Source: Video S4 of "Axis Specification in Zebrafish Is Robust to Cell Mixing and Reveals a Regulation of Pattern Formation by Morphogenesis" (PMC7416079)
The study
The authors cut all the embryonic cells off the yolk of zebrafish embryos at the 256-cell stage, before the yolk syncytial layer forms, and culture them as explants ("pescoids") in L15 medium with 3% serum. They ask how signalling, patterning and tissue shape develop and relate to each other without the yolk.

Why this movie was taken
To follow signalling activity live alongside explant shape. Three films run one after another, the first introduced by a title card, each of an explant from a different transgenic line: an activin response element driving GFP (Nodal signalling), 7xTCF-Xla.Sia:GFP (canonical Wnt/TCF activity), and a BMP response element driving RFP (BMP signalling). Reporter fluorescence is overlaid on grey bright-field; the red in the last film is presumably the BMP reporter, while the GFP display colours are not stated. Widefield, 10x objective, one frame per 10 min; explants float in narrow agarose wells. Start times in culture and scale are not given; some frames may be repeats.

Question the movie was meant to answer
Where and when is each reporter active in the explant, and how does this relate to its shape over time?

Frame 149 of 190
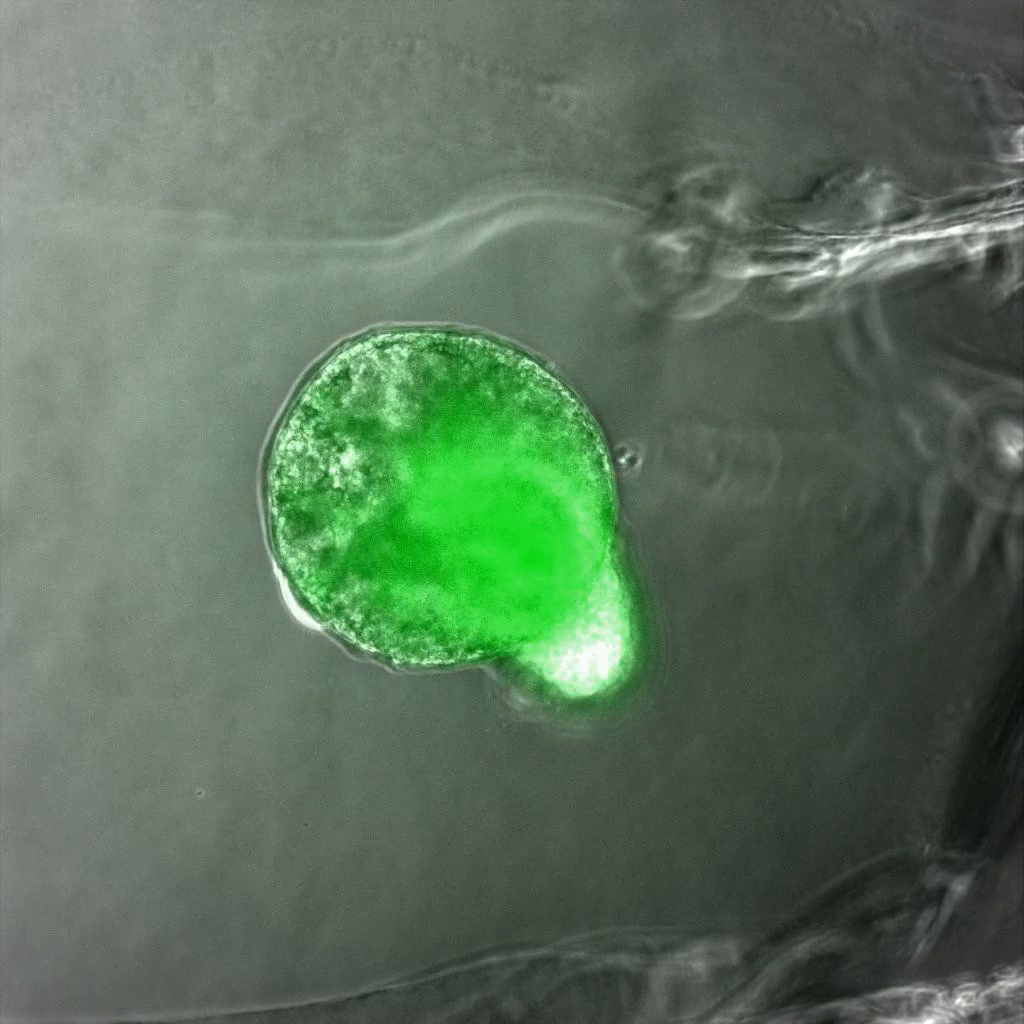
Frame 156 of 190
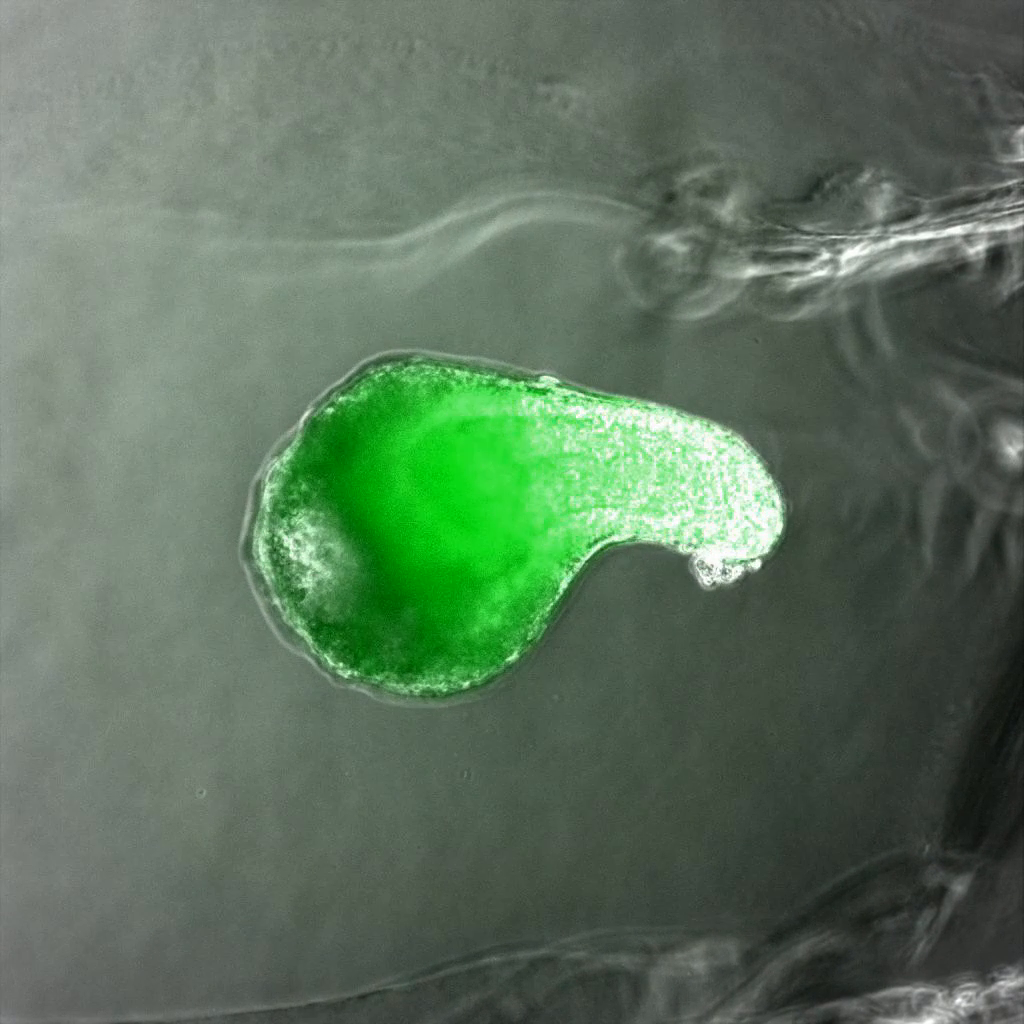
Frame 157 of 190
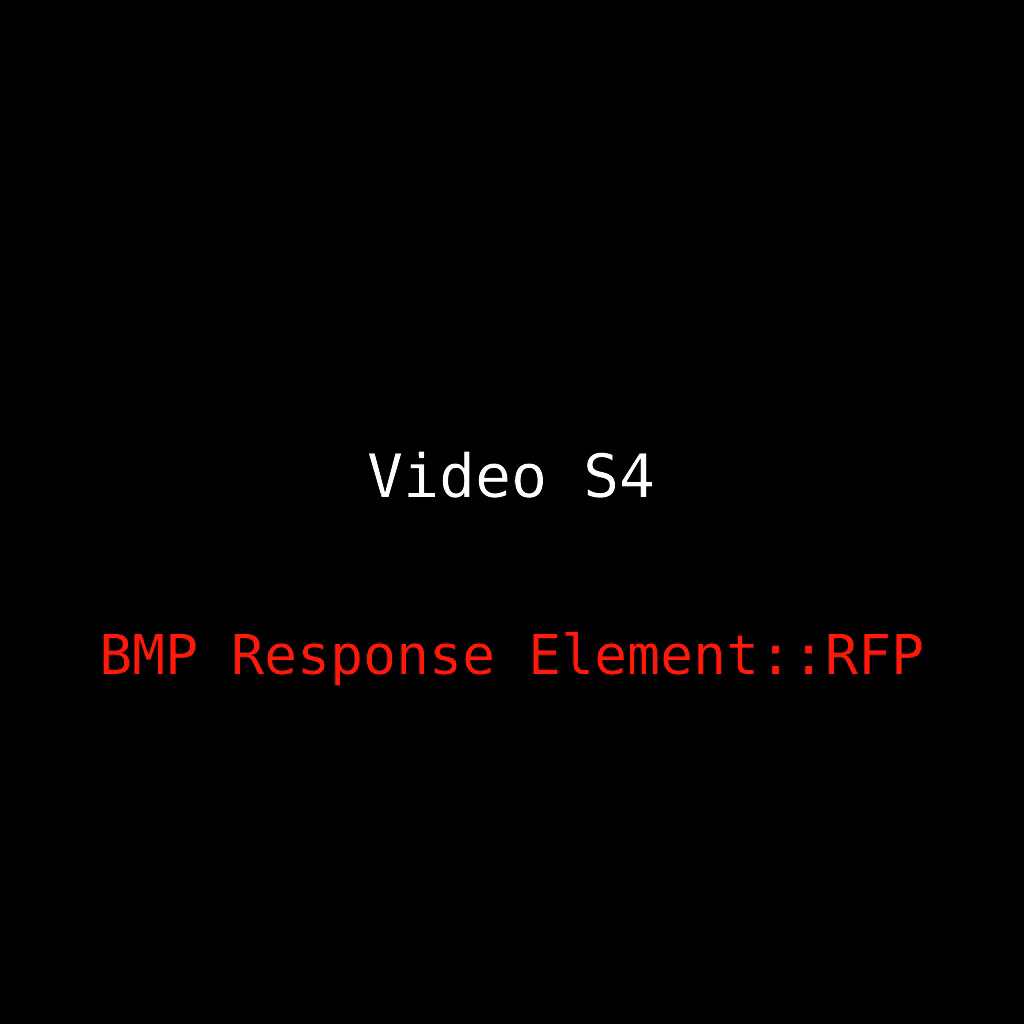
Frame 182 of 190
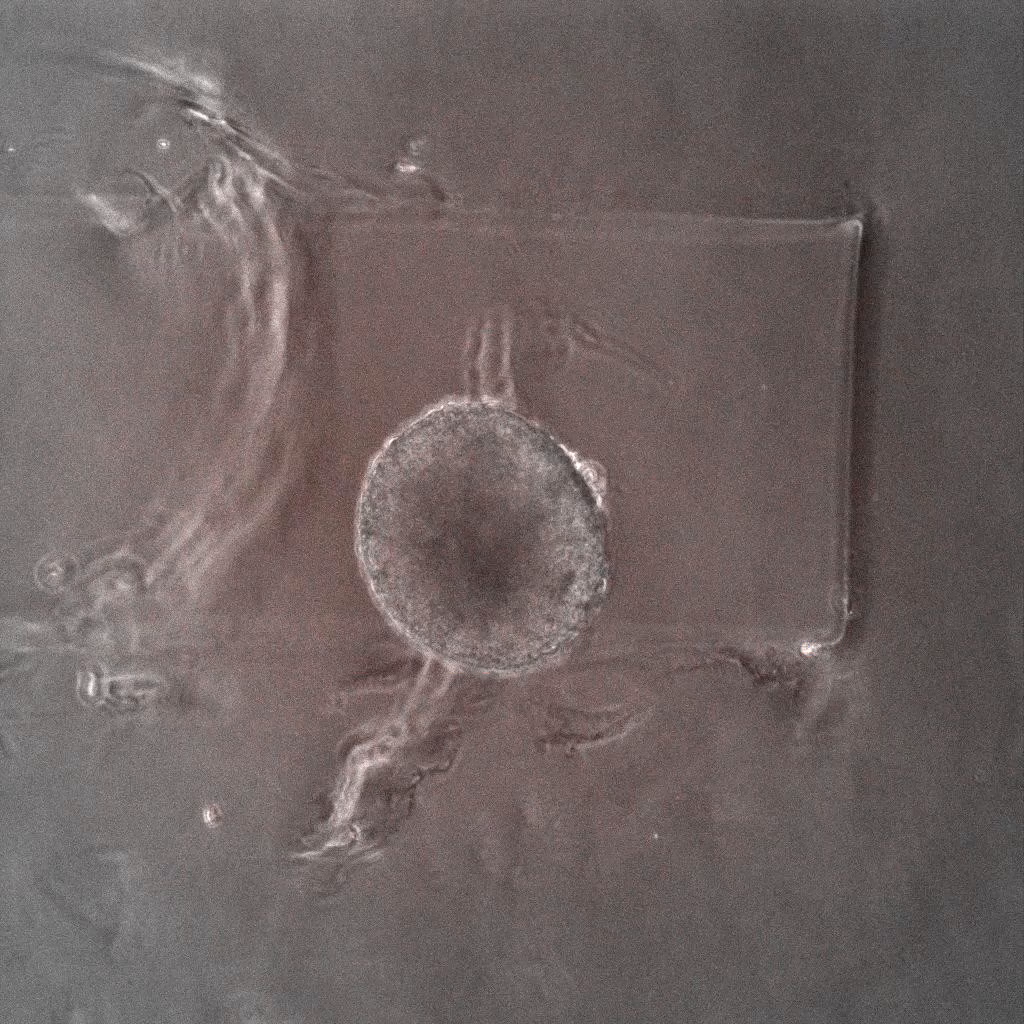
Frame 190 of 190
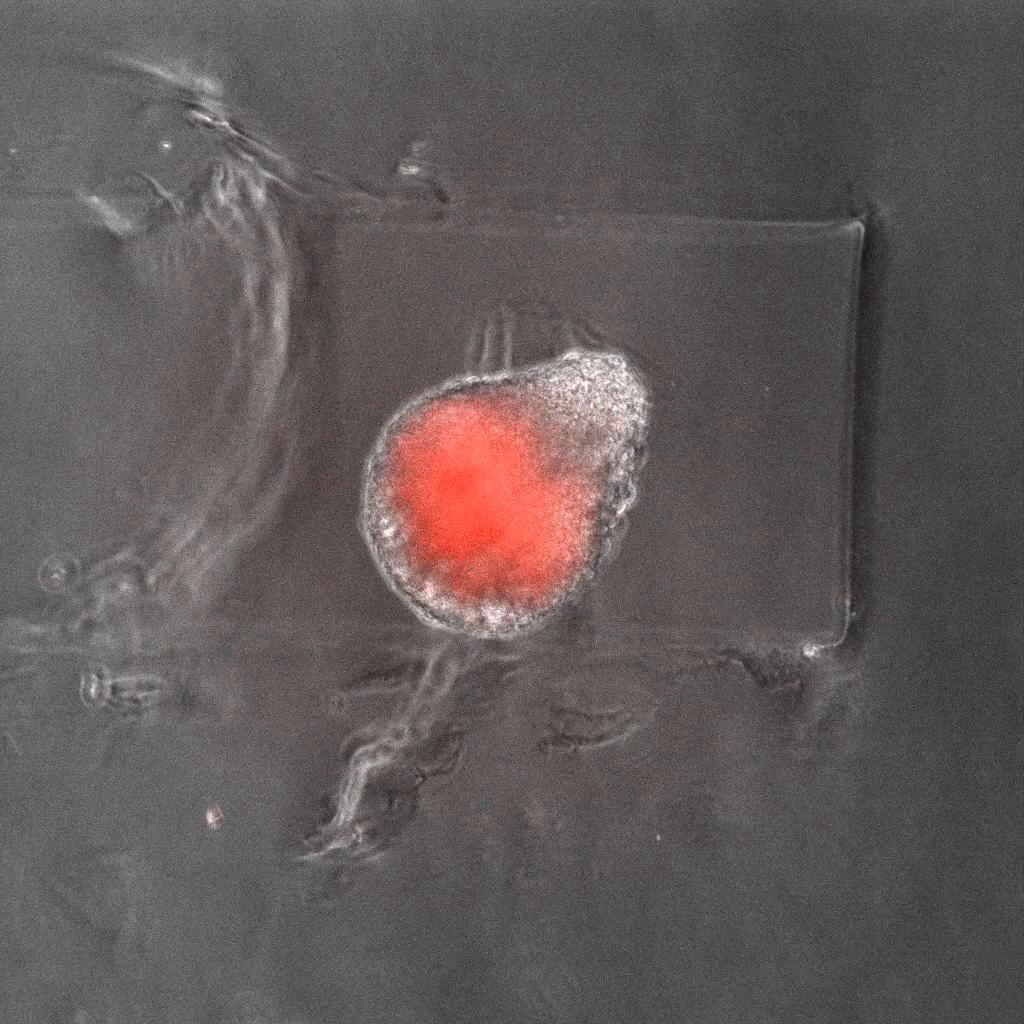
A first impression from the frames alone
A BMP-silent shoulder exists before it bulges, and the later RFP border sits at the neck of the lobe. Seen: RFP rises in the body from about 184 while one shoulder stays at the level of the medium. That shoulder becomes the lobe, and by 190 strong RFP stops abruptly near the neck. Known: in similar explants Nodal-induced Chordin and Noggin1 limit BMP, and excess BMP blocks extension. Inference: a BMP boundary is drawn in round tissue and could choose which cells may extend. RFP persists, so cells that never lit up probably never had strong BMP output; migration of labelled cells out of the lobe would have to be nearly complete to give this border.

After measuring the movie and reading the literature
Future lobe side lacks BMP reporter before bulging
In the one yolk-free zebrafish explant filmed with a red BMP reporter, the side that later pushes out a lobe stayed dim while the rest of the ball lit up, about 20-30 minutes before its outline bulged, which fits earlier reports of a BMP gradient in such explants.

Limits first: this is one explant, one widefield film of nine frames, with no pSmad1/5, depth or cell tracking, so cause and lineage are untested.

A yolk-free zebrafish explant starts as a ball and grows a lobe. The first reader proposed that the future lobe is already silent for BMP output while the ball is round, and that the later reporter border sits at the neck.

The first part is seen. Red rises through most of the ball from 183-184 but lags at the upper-right shoulder: 3 against 19 units at equal depth in 185, 15 against 52 in 187. Of 36 windows around the ball, the one at 30 degrees is the dimmest in each of 184-187, and in bins of equal depth and darkness the shoulder reads 0.0 against 15.4 in 185 and 11.6 against 50.4 in 187. The overlay is additive and unclipped in these frames. The outline stays at 141-143 px until 186, then moves out in the direction of the gap, a lead of two or three frames.

Some results count against a simple reading. The shoulder is already the dimmest window in 182-183, by about 2-3 units in 182, and is paler, so part of the gap is optical; matching covers only 19-42% of its pixels. Shed cells mark the site from 182, so the reporter gap is not the first sign.

The second part fails. Half-maximum red lies inside the rounded body, with only the faint tail near the lobe base, and the border there is no sharper than elsewhere. It does not retreat as the lobe grows.

In two of two sister explants, activin-reporter and TCF signal appear on the future lobe side before the bulge. The likeliest reading is that the wound/dorsal-marginal side has Nodal and BMP antagonists early, hence low BMP output. That a BMP border selects which cells extend is untested; Nodal could drive both.

The paper cites this film only for a correlation and reports even bmp7 mRNA beforehand. Ligand mRNA can be even while response is not, and its Figure 4V shows a chordin pole in a round explant. Schauer 2020 already reports a pSMAD1/5 gradient at 50% epiboly in such explants, before extension at shield; Schauer 2024 shows Nodal restricting BMP through Chordin. What remains new is the live order in one explant. Light sheet with a nuclear reference and the same reporter in blebbistatin-treated explants would test it.

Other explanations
1. Thinner or clearer tissue at the shoulder mimics the gap (about 10% as main cause). For: paler in bright-field (115-120 v 90-105) and lowest window already in 182-183. Against: the static offset is about 2-3 units in 182 while the gap reaches about 15 in 185 and 39 in 187 in matched bins. Only light sheet would exclude it for the unmatched pixels.
2. RFP-positive cells sort out of the shoulder as the lobe forms (about 6%). For: cells mix widely in pescoids (Fig. 2G-L); none were tracked here. Against: the gap is there from 184 and the border creeps outward, not back.
3. Damaged or late-healing tissue that expresses no transgene (about 6%). For: shed cells lie exactly there. Against: it goes on to form the lobe, and in the sister films this side is bright, though with other transgenes.
4. Display artefact (about 3%). For: medium red falls 16.5 to 5.9, red clips late. Against: within-frame comparison, additive overlay, 184-187 unclipped.
Under all of them mRFP lags BMP, so the true asymmetry could be older, and a recent BMP onset in the shoulder could be missed.

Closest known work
Nearest: PMC7190352 (Schauer 2020, eLife; opened). Same: zebrafish blastoderm explants cut at 256 cells; a BMP gradient detectable by pSMAD1/5 at 50% epiboly (n=29, wound site and gsc:GFP marked), while extension starts at shield stage. Differs: fixed, no live reporter; I read text and caption, not the image, so the exact low-BMP position relative to the wound is not verified.
PMC10911127 (Schauer 2024, Development; opened). Same: low pSmad5 at the elongation site; Nodal needed before gastrulation onset to restrict BMP, through chordin; argued not to be secondary to morphogenesis. Differs: images from shield onward, fixed.
PMC7416079 (source; opened): same film, correlation only.
PMC7250581 (Williams 2020): seen in search, not opened.
Left as new: the live order, reporter gap then bulge on the same side, in one explant.

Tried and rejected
First contour (texture plus closing) swallowed the agarose struts; a radial path search replaced it, still about 10 px outside tissue and wrong at the lobe in 190. RFP centroid in 182-183 and gap lengths in 183 are noise, not used. Medium noise as a test of display gain was inconclusive. Sharp border at the neck was tested and rejected. The fixed-centre test fails in 189. The fitted thickness model extrapolates at the pale shoulder and its controls diverge late, hence the matched-bin repeat. In the activin film, segmentation before 53 includes debris and 18-24 px corners come from the squared shape in the well; only the turn to 232 deg at 61 was read as bulge onset. Cell tracking or PIV was not attempted (10-min steps, speckled bright-field).

